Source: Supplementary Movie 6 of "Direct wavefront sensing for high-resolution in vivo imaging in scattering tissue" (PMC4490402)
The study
The authors use adaptive optics (AO) in the living mouse brain. They measure how tissue distorts light from a near-infrared fluorescent guide star, and a deformable mirror reshapes the excitation beam to compensate.

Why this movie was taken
It tests AO in functional imaging. Two-photon time lapse of neurons expressing the calcium sensor GCaMP6s (grey, brighter when calcium rises), 600 μm below the pia in the visual cortex of a transgenic mouse (Thy1-GCaMP6s GP4.3 according to the text). Left panel: AO OFF; right panel: AO ON. The correction was measured 100 μm above this plane. The mouse sees drifting gratings in eight directions, 5 s each (10 imaging frames), interleaved with 5 s of black screen; the set is repeated five times, 800 frames in all. The striped arrow icon at top left, present only in some frames, probably marks the grating and its drift direction. No clock is printed; the scale bar length is not stated for this movie.

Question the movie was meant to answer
What structures and calcium signals can be seen at this depth during visual stimulation, without and with AO?

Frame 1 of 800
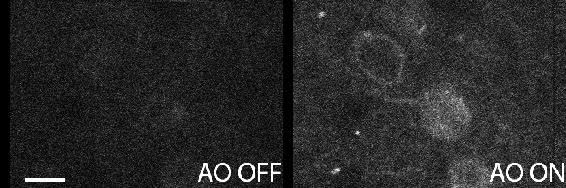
These are cortical neurons, probably layer 5 pyramidal cells given the 600 μm depth and the known Thy1 expression pattern, embedded in a neuropil of dendrites and axons. When such a neuron fires, voltage-gated channels admit calcium, which binds GCaMP6s and brightens it; in upper-layer visual cortex of this mouse line the signal then halves in roughly 0.4 s on average, with wide variation (PMC4177405), so it reports recent spiking rather than single spikes. Many visual cortical neurons prefer particular grating orientations or directions, and the eight drift directions will test which cells and processes here respond.

With AO, one soma appears as a thin ring, because GCaMP6s fills its cytoplasm but is largely kept out of the large nucleus. Its neighbour glows throughout, probably because the plane cuts cytoplasm near one pole and misses the nucleus; GCaMP6 was reported to stay out of the nucleus in these Thy1 lines even in old mice (PMC4177405). A thin neurite, probably a dendrite, runs from this filled soma toward the ring-shaped cell. Other somata lie partly in view, and small bright spots could be neurites in cross-section, boutons or autofluorescent granules. Without AO, the same cells almost vanish. Tissue aberrations weaken two-photon excitation, and that panel may also cut a slightly different depth, so dimness there does not mean silence.

No grating icon is shown, so the cortex is probably facing a black screen. The dim ring cell fits low resting calcium, but one frame cannot separate activity from expression level.

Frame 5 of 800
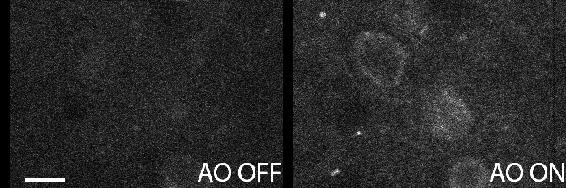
The filled neuron loses calcium signal over these roughly 2 s, together with much of the tissue around it. With AO, its soma brightens slightly and then dims by about a fifth within 1 s. Both flanks dim to a similar degree, the neurite toward the ring cell fades into the neuropil, and the ring cell and neuropil lose about 10 to 15% at the same moment. The likely cause is calcium falling after shared network activity, with GCaMP6s dimming as calcium unbinds, because the brightest small spots keep their place and show no consistent drop. Brain motion through the focal plane would usually have altered these spots as well, so it is the weaker explanation, although a very small shift in depth cannot be ruled out.

The ring cell keeps its dark nucleus and dim cytoplasm, with no strong calcium rise. The brightest spots hold steady, which fits autofluorescent granules better than active boutons, though the interval is short. No grating icon has appeared, so nothing here can be called a visual response.

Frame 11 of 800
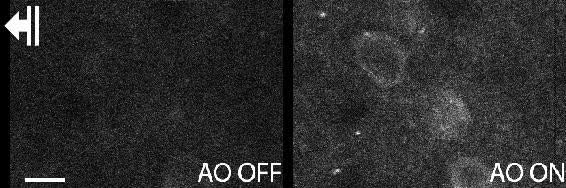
The cortex has just begun receiving its first drifting grating, but none of these neurons shows a clear calcium response yet. The icon is present now, at most about 1 s after onset. In mouse visual cortex, spikes typically follow a visual stimulus within about 0.1 s, but somatic GCaMP6s takes a few hundred milliseconds to approach its peak, so the lack of a rise does not yet mean these cells ignore this direction.

The filled neuron brightens, dims and recovers by about a fifth over these seconds, mostly before the icon appears, and the neuropil rises and falls with it. The ring cell keeps the same elongated outline throughout, and the small bright spots stay in place and vary less than the filled cell. Shared fluctuations in calcium, from spontaneous network activity, therefore explain the changes better than movement of the brain through the focal plane. The ring cell's cytoplasm stays dim, giving a baseline for judging later responses. Without AO, these somata remain too faint to judge.

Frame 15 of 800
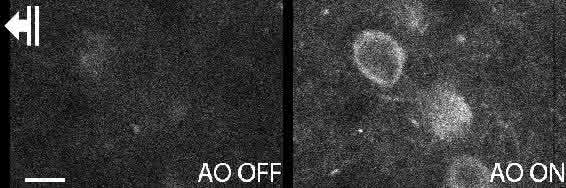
The ring cell now shows the first convincing calcium rise, probably because the grating is driving it to spike. With AO, its whole cytoplasmic rim brightens within about 1 s and is brighter still 1 s after that, while the nucleus stays darker. Sustained firing would do this, with calcium entering faster than it is cleared and GCaMP6s integrating the spikes.

The filled neuron rises by about 70% at the same time, and the partly visible soma below it and the surrounding neuropil also brighten by about a quarter, so activity extends to several cells and their processes. The neurite toward the ring cell reappears, although some of this may be tissue returning to focus. Motion alone explains the ring poorly: its entire rim brightens while the small bright spots do not, which also supports their being autofluorescent granules.

Without AO, the ring cell's site shows only a diffuse glow and the filled cell's site a small faint spot. That panel seems to cut the tissue at a different depth, so the missing nucleus there cannot be put down to aberration alone. One presentation cannot separate direction preference from a general onset or arousal response.

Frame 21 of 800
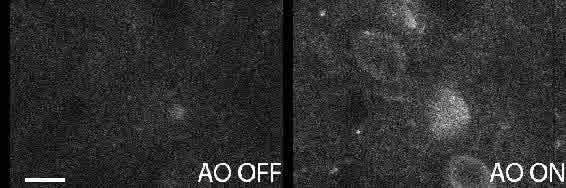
The ring cell's calcium transient is ending, and it began to fall while the grating was still on. With AO, its cytoplasmic rim is still bright midway through the grating but is approaching baseline before the icon disappears, about 2 s later at most. Spiking probably slowed before stimulus offset, through adaptation, inhibition or a response tied mainly to onset, while pumps and exchangers cleared calcium. The rim dims all round while the neighbouring soma stays bright, so motion alone is an unlikely cause.

The filled neuron shares the transient but loses it more slowly. Its signal falls by about a fifth from its peak yet remains well above the level before the grating, so it probably keeps firing, or clears calcium more slowly, while the ring cell quietens. A structure at the upper edge, which also flared early in the grating, brightens again as the screen goes black; this could be an offset response, spontaneous activity or motion.

Without AO, the ring cell's glow is lost sooner, and the filled cell's site brightens just after the grating while its AO counterpart is falling. The two panels therefore cannot be read as one event.

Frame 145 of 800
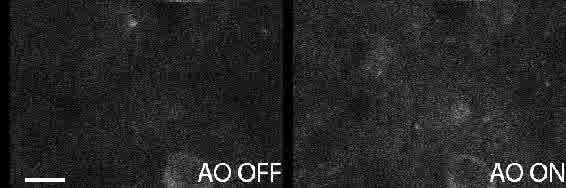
Both main neurons fire repeatedly while the plane slides off them, so calcium and depth change together over this minute. With AO, the ring and filled cells flare again within about 2 s of the first grating's end, and then repeatedly during the next gratings and in darkness; the ring cell is brightest in the dark after the third grating. Their activity is therefore not confined to visual stimulation.

Meanwhile the filled neuron shrinks to about half its width, the ring cell becomes a diffuse patch without a clear nucleus, and the old spots are gone. Falling calcium could dim a soma but not change its cross-section, so brain or focus drift is probably responsible, and this loss is not silence.

Around the latest diagonal grating, the ring cell's patch and nearby neuropil brighten after onset, then dim before it ends, as in the first presentation. This fits an early visual response. A small process above the ring cell brightens about 2 s before the grating, peaks during it, and flashes once more as the screen goes black, so its activity began spontaneously or through motion.

Without AO, that process and the lower soma are bright at the end, out of step with AO, and the drift seen with AO is largely absent. The panels were therefore probably recorded at different times.

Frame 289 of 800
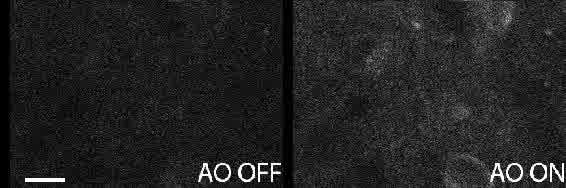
The two neighbouring neurons sometimes fire together and sometimes in turn, so the patch is not responding as a unit. With AO, both flare in the first 1 to 2 s of the second rightward grating, after the ring cell alone has flared late in the leftward one.

Around the latest upward grating they separate. The compact remnant of the filled neuron brightens sharply within about 1.5 s of onset, together with several small spots and thin neurites, then is near baseline about 2 s later. Shared calcium entry during a spike burst would explain this, and these spots are therefore probably active dendrites or boutons rather than granules. The ring cell stays dim through the grating, then brightens across its profile after the screen goes black, peaks about 2 s later and is dim 1 s after that. That fall is compatible with the fast clearance reported for this mouse line (PMC4177405). The rise could be an offset response or spontaneous firing. A soma near the upper edge comes and goes, through activity or motion.

Without AO, the filled cell's site brightens modestly with its counterpart and the ring cell's site glows about 1 s earlier than its own. Stimulus locking could produce such similar timing even in separate recordings.

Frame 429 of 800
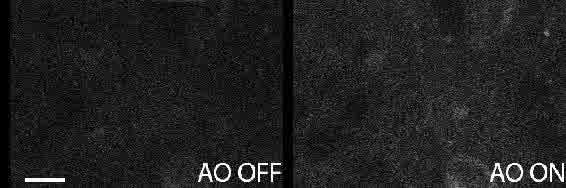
The patch shows two successive bouts of activity around the downward-drifting grating. With AO, the lower soma's cytoplasmic rim, the neuropil and a small process near the upper edge are brightest about 3.5 s after onset, probably because these structures are driven to spike by the grating or by ongoing network activity. They fade within about 1 s. A fall this fast is possible for calcium clearance, because visual responses in upper-layer cells of this mouse line halve in roughly 0.4 s on average (PMC4177405), and the soma's dark nucleus keeps its outline.

The ring cell stays dim during the grating and is modestly brighter about 2 s into the black period, along with a much stronger rise in the upper-edge soma. The ring cell also brightened after the last upward grating, which suggests an offset response to this shared orientation. However, it showed no clear rise after the earlier downward gratings or the first upward one, so spontaneous firing remains at least as likely.

The somata keep nearly the same positions, so drift has slowed. Without AO, the lower soma is bright just before the grating but faint when its AO counterpart peaks, as separate recordings would produce.

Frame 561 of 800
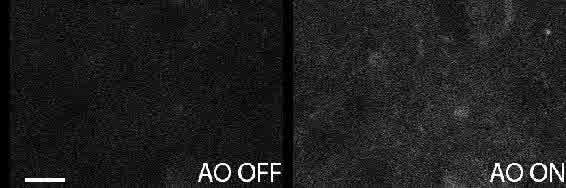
Activity in this patch is mostly spontaneous, peaking before the diagonal grating rather than during it. With AO, several fine neurites and the neuropil brighten about 2 to 3 s before onset. By about 0.5 s before it, the ring cell's diffuse patch and the rims of the upper-edge and lower somata are bright. Most then dim within about 1 s, which rapid calcium clearance can explain without motion. The ring cell's rise so late in the black period gives further reason to doubt a true offset response.

Individual small structures also signal separately. One spot beside the filled neuron is bright for several seconds of darkness, then gone by grating onset; another, near the upper edge, is bright as the black period begins and flashes again during the grating. These are probably boutons or dendritic segments, possibly of neurons firing outside this plane, although brief focus shifts could contribute. A steady spot elsewhere keeps its brightness as the neuropil rises and falls, so it is more likely a granule.

The grating itself brings only modest brightening, in the upper-edge soma and filled neuron. The somata hold their positions, so slow drift remains small. Without AO, the steady granule is only faintly detectable and the fine neurites are lost.

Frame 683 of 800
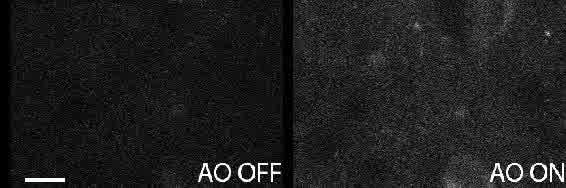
The filled neuron fires briefly during the rightward grating, following spontaneous activity in nearby processes. With AO, a small process near the upper edge flares about 2.5 s before the grating, is back at baseline 1 s later, flashes more weakly 1 s after that and is lost again by stimulus onset. These are two separate brief events rather than one slow decay. The neuropil brightens with both, so shared bursts of calcium entry are likely, although brief focus shifts could contribute.

Within about 1.5 s of grating onset, the filled neuron brightens strongly along with the neuropil, one small spot beside it and several fine neurites, then is near baseline 1 s later. The probable granule barely changes, which favours a calcium rise over motion. The cell also flared in the first two rightward gratings but not in the next two, and in an earlier upward grating, an orthogonal orientation. It may therefore be broadly tuned, respond unreliably, or reflect network-wide activity. The ring cell shows no comparable rise.

Without AO, the upper process is visible early in the grating and the filled neuron brightens just after it ends, out of step with AO, again favouring separate recordings.

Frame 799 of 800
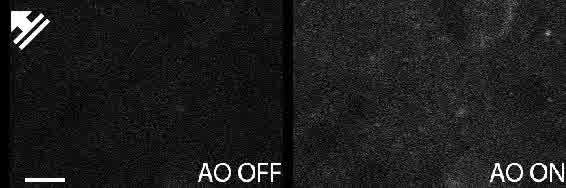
The patch ends the movie with brief bouts of activity in darkness and during the final diagonal grating. With AO, the small process near the upper edge brightens modestly soon after the previous grating ends, dips, and peaks about 2 s into darkness with the neuropil, the filled neuron and several small spots. This could be an offset response or spontaneous firing. A thin curved neurite appears later in darkness, probably carrying its own calcium signal.

Within about 1.5 s of the last grating's onset, the upper process, filled neuron and long fine neurites brighten. All fall back 1 s later; the filled neuron then brightens a second time with the ring cell, while the process does not, and both are dim 1 s after that. Such pulses fit short bursts followed by rapid calcium clearance, although focus shifts could contribute. One spot beside the filled neuron signals in both darkness and grating, so it is probably a recurrently active bouton or dendrite.

These mixed timings fit visual drive on top of ongoing activity, but averaging repeats would be needed to establish tuning. Without AO, glows mark the ring cell and filled neuron, but the fine processes remain largely unresolved.

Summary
Cortical neurons, probably layer 5 pyramidal cells, take in calcium when they spike; GCaMP6s brightens, then fades within about a second as calcium is cleared. Visual input and ongoing network activity both drive these signals. Across all 40 gratings, the neuropil peaks about 1 to 1.5 s after onset, on average and in both panels, then returns toward baseline while the grating continues. In other work, upper-layer neuropil also responds to gratings, more reliably than nearby somata (PMC5519560).

With AO, the ring cell and filled neuron brightened together during the first grating (about 7 s). The ring cell fell toward baseline before it ended, but both flared repeatedly until about 40 s, in light and darkness. Over the first minute the plane slid off both somata, probably through brain or focus drift, so later dimness is not silence. The filled neuron flared during rightward (about 96 and 336 s) and upward (about 136 s) gratings. The ring cell brightened after one upward grating (about 142 s), weakly after a downward one (about 212 s), and before a diagonal one (about 274 s). Fine processes signalled in darkness and light until 400 s.

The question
The movie answers this partly. With AO, somatic rims, dark nuclei, a neurite joining the filled cell's flank, fine neurites and small spots are visible (frames 1 and 15), and calcium changes can be assigned to single somata or processes (frames 11–21, 271–287, 671–675).

Early comparison with AO OFF is unfair: from its first frames that panel shows the plane AO ON reaches only around frames 240–320, and it barely drifts. Once the planes roughly match (frames 241–799), the filled cell's remnant, a process, a spot and a probable granule stand out about 3 to 5 times more strongly from their surroundings with AO. AO OFF still reports the average onset response and some somatic transients.

Separate recordings are therefore likely, and individual transients should not be matched between panels. Direction tuning is not shown: the filled neuron flared in three of five rightward gratings and strongly in only one upward grating, while its cross-section kept changing.

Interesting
1. The neuropil shares brief bouts with many processes, and these bouts follow grating onset on average but also occur in darkness. A probable granule does not follow them, which argues against laser fluctuation or motion as the main cause. This looks like onset drive on top of network activity; confidence is moderate. Faster imaging with blank trials and simultaneous field-potential recording would test it.

2. Small spots signal separately from nearby somata, and one beside the filled neuron is active in darkness and light at the end. They may be boutons or dendrites of neurons outside the plane. Independent signalling is moderately certain, their identity is not. Sparse labelling with a calcium-insensitive red marker and fast volume imaging would identify them and control for focus.

3. The filled neuron glows throughout its soma while the ring cell excludes sensor from its nucleus. As the plane drifts, the filled profile shrinks steadily to less than a third of its width, so it was probably cut near a pole, and the compact remnant may be its tip or an emerging dendrite. Nuclei were reported to stay free of sensor in these Thy1 lines (PMC4177405), so nuclear entry is unlikely; confidence is moderate. A z-stack with a nuclear marker would decide.

